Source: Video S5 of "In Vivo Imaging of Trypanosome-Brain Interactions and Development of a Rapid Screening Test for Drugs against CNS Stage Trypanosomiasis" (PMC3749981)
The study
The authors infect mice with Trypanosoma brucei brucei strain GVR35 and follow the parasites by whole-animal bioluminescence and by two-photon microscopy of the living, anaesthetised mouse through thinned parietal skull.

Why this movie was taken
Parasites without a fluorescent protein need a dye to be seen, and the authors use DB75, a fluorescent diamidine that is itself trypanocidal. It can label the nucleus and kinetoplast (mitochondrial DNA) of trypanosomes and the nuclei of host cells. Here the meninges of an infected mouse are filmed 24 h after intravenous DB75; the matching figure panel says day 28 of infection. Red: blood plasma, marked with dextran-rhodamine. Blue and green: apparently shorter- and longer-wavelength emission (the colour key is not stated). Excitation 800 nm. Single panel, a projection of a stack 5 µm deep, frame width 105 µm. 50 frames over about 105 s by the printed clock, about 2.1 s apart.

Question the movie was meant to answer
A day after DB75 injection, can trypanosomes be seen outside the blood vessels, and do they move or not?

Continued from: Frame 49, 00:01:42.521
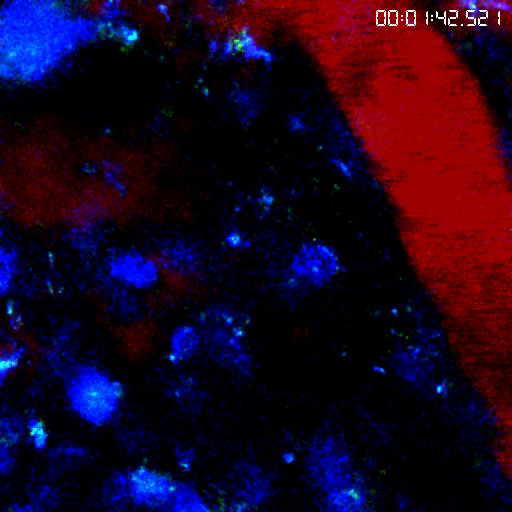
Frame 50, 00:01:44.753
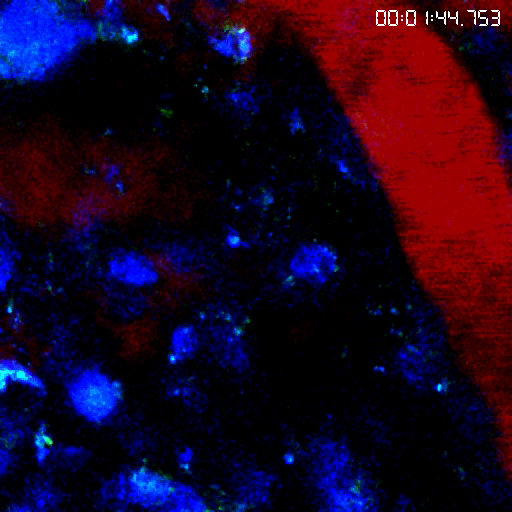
The likely trypanosome at the small dextran patch now enters farther into the tissue, showing the clearest parasite outline so far. Its leading end advances about 5 µm or more in 2.2 s as the blunt fragment becomes a smooth, tapering crescent at least 11 µm long, cut by the field edge. Flagellar bending would explain this curve and speed. Its two bright spots could be nucleus and kinetoplast, but this cannot be confirmed.

The rod below it narrows and shifts about 2 µm, with a strong longer-wavelength grain now projecting from one side. This supports a visiting parasite with DB75 in its nucleus or kinetoplast, although a host granule could overlap it.

Near the upper vessel, the arm disappears and the patch gathers into a body about 8 µm across, consistent with one or two wriggling parasites. The resting rod and paired bodies stay in place. Living, motile trypanosomes therefore probably persist outside vessels a day after DB75; whether the still bodies are drug-killed parasites remains unresolved.

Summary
The meninges here hold a perfused vessel whose wall keeps most dextran inside, beside a space containing anchored host nuclei and, probably, swimming trypanosomes. DB75 has left the blood and marks both. Flagellar beating is the likely motor: bodies make net moves of about 2-6 µm/s while neighbouring nuclei stay put, and they come and go as they cross the 5 µm layer. Early movers worked beside the vessel wall (0-6 s), near the upper vessel wall (from the start, at first out and back about one spot) and beside the large labelled mass (about 13-43 s). From 59.6 s a beaded body swam through a dextran-free gap near a small dextran patch, where two bodies were seen at 66.0 s. Another surfaced near the lower host cells at 57.6 s and swam off with its longer-wavelength cluster at 72-74 s. From about 79 s a swimmer ran from the patch to a host nucleus, slid along it and broke away at 93.8 s, again with a second body at the patch. Probable visitors also passed outside both walls of the large vessel. The paired bodies and the resting rod stayed in place throughout. A crescent-shaped body entered at 104.8 s.

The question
The movie answers partly: yes on extravascular movement, less firmly on identity. Probable living trypanosomes swim outside the vessels 24 h after DB75. The best evidence is the 59.6-61.7 s move into dextran-free tissue, the matched travel at 70-74 s, the run and escape at 81-94 s, and the crescent at 104.8 s. T cells, averaging about 10 µm/min in infected meninges (PMC4400075), are too slow to explain these runs, though individual slower or shape-changing bodies could be host processes. The study's other movies support this: a DB75-labelled infected mouse shows many travelling bodies, whereas the diminazene-treated companion shows labelled nuclei but none travelling over 6 s. Still bodies also exist, but dead parasites cannot be told from host material. The parasites carry no independent label and no nucleus-kinetoplast pair was confirmed. Other work found motility unaffected for up to 3 h after DB75 (PMC4400075); whether it is reduced at 24 h cannot be judged here.

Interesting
1. Longer-wavelength signal travels with some swimmers (70-74 and 92-96 s). In other infected mice DB75 gave trypanosome nuclei and kinetoplasts longer-wavelength fluorescence (PMC4400075), so a parasite may carry drug on its DNA yet still swim; acidocalcisomes are an alternative. Confidence: moderate for shared travel, low to moderate for the organelle. Test: film parasites with a fluorescent nuclear protein and a tagged acidocalcisome protein after DB75.

2. Swimmers repeatedly use the same places: the small dextran patch, the large mass's edge and the outer vessel wall. Tissue fibres or host surfaces may channel or hold them, though several parasites or exits in depth could mimic this. Confidence: moderate for reuse, low for channelling. Test: fast volumetric tracking with collagen imaged by second harmonic.

3. The large vessel's plasma edge stays sharp while probable parasites move just outside. Parasites could therefore occupy this tissue without gross leakage at that moment; when or where they crossed is unseen, and slow or earlier leakage is possible. Confidence: moderate for the sharp edge, low for the inference. Test: time-lapse of different-sized tracers with labelled endothelium and fluorescent parasites.

